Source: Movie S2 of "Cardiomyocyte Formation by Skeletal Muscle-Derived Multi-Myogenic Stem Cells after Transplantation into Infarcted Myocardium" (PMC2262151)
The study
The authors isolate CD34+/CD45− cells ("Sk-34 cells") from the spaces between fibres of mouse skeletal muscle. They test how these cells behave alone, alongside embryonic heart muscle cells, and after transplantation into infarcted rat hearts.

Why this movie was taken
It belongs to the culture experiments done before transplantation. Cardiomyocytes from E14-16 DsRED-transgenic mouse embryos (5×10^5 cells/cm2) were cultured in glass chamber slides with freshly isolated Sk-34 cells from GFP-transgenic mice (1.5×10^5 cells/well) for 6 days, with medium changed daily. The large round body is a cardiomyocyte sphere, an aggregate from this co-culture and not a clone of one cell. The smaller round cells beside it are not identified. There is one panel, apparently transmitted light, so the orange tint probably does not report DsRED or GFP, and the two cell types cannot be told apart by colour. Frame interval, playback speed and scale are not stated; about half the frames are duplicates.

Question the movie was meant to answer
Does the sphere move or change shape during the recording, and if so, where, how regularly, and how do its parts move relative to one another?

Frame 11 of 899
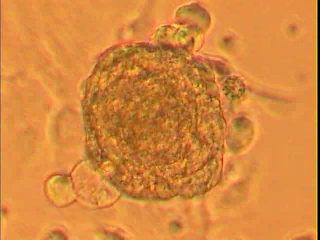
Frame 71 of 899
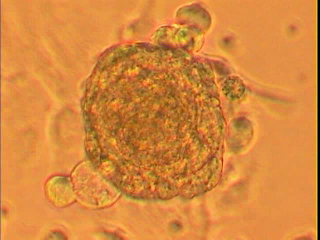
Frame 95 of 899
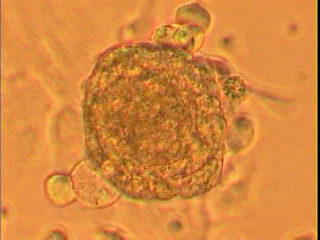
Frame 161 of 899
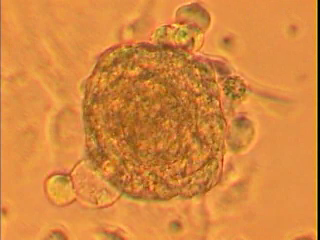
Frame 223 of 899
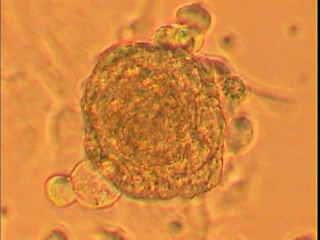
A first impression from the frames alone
Beat intervals fall into separate clusters near 1, 2, 3 and 4 times a 17-frame unit. Seen: up to about frame 823 the noted peaks give intervals of 14-20, 34-36, 48-56 and 68 frames. None falls at about 21-33, 37-47 or 57-67, and no pause exceeds about four units. At the skipped times no region shows even a weak local twitch, so each missing beat is missing for the whole sphere. Established: a protected or poorly coupled pacemaker with exit block gives pauses near whole multiples of its cycle. Inference: a small hidden clock may keep time through the pauses while its impulses fail near their source. Against this, 243 to 299 (about 56 frames) fits poorly, the peaks are timed only to about 2 frames because many frames are duplicates, and the unit was chosen after seeing the data.

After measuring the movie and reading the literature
Heart-cell ball skips whole beats in steps
In one film of one ball of embryonic mouse heart cells grown with muscle-derived cells, 19 of the first 22 gaps between beats last close to one, two, three or four times the same short interval, as if single beats of a regular rhythm were dropped; what drops them is not visible.

The mechanism cannot be tested here: there is no electrical record, no coupling blocker, no second sphere and no sphere without Sk-34 cells. The test of an independent, metronomic clock came out against it. What follows concerns one sphere.

The sphere beats as a unit: a few-frame twitch, then rest. It made 27 twitches. To frame 824, 19 of 22 intervals lie within 2 frames of one to four times 17 frames (21 of 26 in the whole film), with none in the gaps named by the first reader. Exact counts depend on the unit: at 17.2 frames the count is 17 of 22. Surrogates allowed their own best unit never matched the clustering. The unit learned from the first 11 intervals fits all of the next 11; the reverse fits 8 of 11. Three intervals misfit (54.9, 48.5, 20.1), and after 824 only 2 of 4 fit.

A slow beat with a fixed after-beat would create some multiples by subtraction. It fails: the 13 intervals between first beats alone still cluster.

At missed beats the average sphere movement is 0.0 +/- 0.1% of a twitch, at 11 usable of 27 predicted times. An uncorrected test showed a tiny excess. Local twitches of 10% would almost always have been seen, but 5% ones only a third of the time, so a small hidden driver is not excluded. A ripple in the pauses proved to be a 15-frame video artefact. Short- and long-interval beats share a mean onset pattern, though single beats are noisy.

The best reading, inferred, is dropped beats of one rhythm. Multiples without shortening are the clinical sign of exit block. A subthreshold oscillation restarted by each beat fits equally well. Timing errors accumulate more than a metronome allows (p about 0.002), while resetting and variable-cycle rhythms both fit. Classical Wenckebach shortening is barely testable, because no two short intervals were adjacent.

The Sk-34-only movie shows irregular beating without clear clusters in 13 intervals, a weak comparison.

The source paper calls the contraction vigorous and synchronous; passages read and Figs 1-3 show no beat timing. The nearest paper I opened reports the same clusters and gaps in dogs. A 1999 culture paper on propagation failures, seen only by title, may report it in culture. The rhythm is real, unreported in the passages read, and a new case of a known kind.

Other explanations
1. Slow cycle of about 67 frames with a fixed 17-frame after-beat, so 50 = 67-17 by arithmetic. For: 9 of 22 intervals are short and follow a long one. Against: the 13 first-beat intervals alone are near 2-5 units; couplet surrogates reach Q 0.64 (95%) v 0.88 observed, 0 of 10000. About 8%.
2. Two or more foci. Against: same mean onset pattern after short and long intervals. For: late beats differ a little (r 0.83), single beats are noisy (r down to 0.13), and mechanics at 2-frame sampling would miss nearby foci. About 10%.
3. Chance, with the unit picked afterwards. Against: free-unit surrogates, cross-prediction and split halves. About 2%. For caution: one sphere, 22 intervals.
4. Wenckebach (type I) exit block. Mean errors for 1-4 units are +0.4, +0.5, -0.2, +0.5 frames, so pauses are not shorter than multiples. But progressive shortening needs two conducted intervals in a row, and there were none before 824, so this is only weakly tested. About 4%.
5. Video artefact. A ripple of exactly 15.0 frames, 0.3% of a twitch, is locked to file frame number and present in static background; beats are not locked to it (R 0.06 v 0.87 at 17.07). Dropped capture frames might explain the 3-4 frame misfits but not the clusters. Under 1%.

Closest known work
NEAREST OPENED: PMC11099791 (passages). Dogs with sinus node dysfunction: beat intervals cluster at multiples of the shortest (660 ms x2, x4; 390 ms x5) with empty gaps, attributed to exit block and supported by a computer model. Same: clusters, empty gaps, inference. Differs: whole animal, ECG, disease. LEFT AS NEW: only the same pattern in one cultured embryonic cardiomyocyte/Sk-34 sphere.
PMC5642031 (opened): in sinoatrial exit block the pause is a multiple of the normal interval; in sinus arrest it need not be. Human ECG.
PMC9780451 (opened): model in which subthreshold oscillations of non-firing cells sum to fire an excitable cell; relevant to form (b), no such interval data in the passages read.
PMC8178324 (opened): mouse and hES cardiomyocyte clusters, mean intervals and variability; no multiples in the passages read. It cites Igelmund 1999, 'Action potential propagation failures in long-term recordings from embryonic stem cell-derived cardiomyocytes in tissue culture': title only, not opened, not found by search; it may already report this pattern in culture.
PMC4337365 (opened): review of exit block and pauses. PMC8802108 (opened): long intervals by cut-off, not as multiples. PMC4722014 (not opened, snippet): exit block with long PP twice the short.

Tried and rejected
1. Small bumps in pause traces looked like a hidden oscillation: a 15.0-frame video artefact, also in static background.
2. Local twitches in pauses: none above z = 6. A block-level excess at skipped times (z up to 3.9, but also down to -4.1) and a 0.07 +/- 0.03 grey-level sphere excess did not survive the flank-corrected test, which had only 11 usable skips. Twitches of 5% or less would usually be missed.
3. Separate origin for short-interval beats: not seen.
4. Independent metronome: shuffled-interval test inconclusive (p = 0.25), simulation against it (p about 0.002).
5. Clustering in Movie S1: not found.
6. Smaller area of one-unit beats (4.78 v 5.02, SD 0.2): too close to sampling and baseline effects.

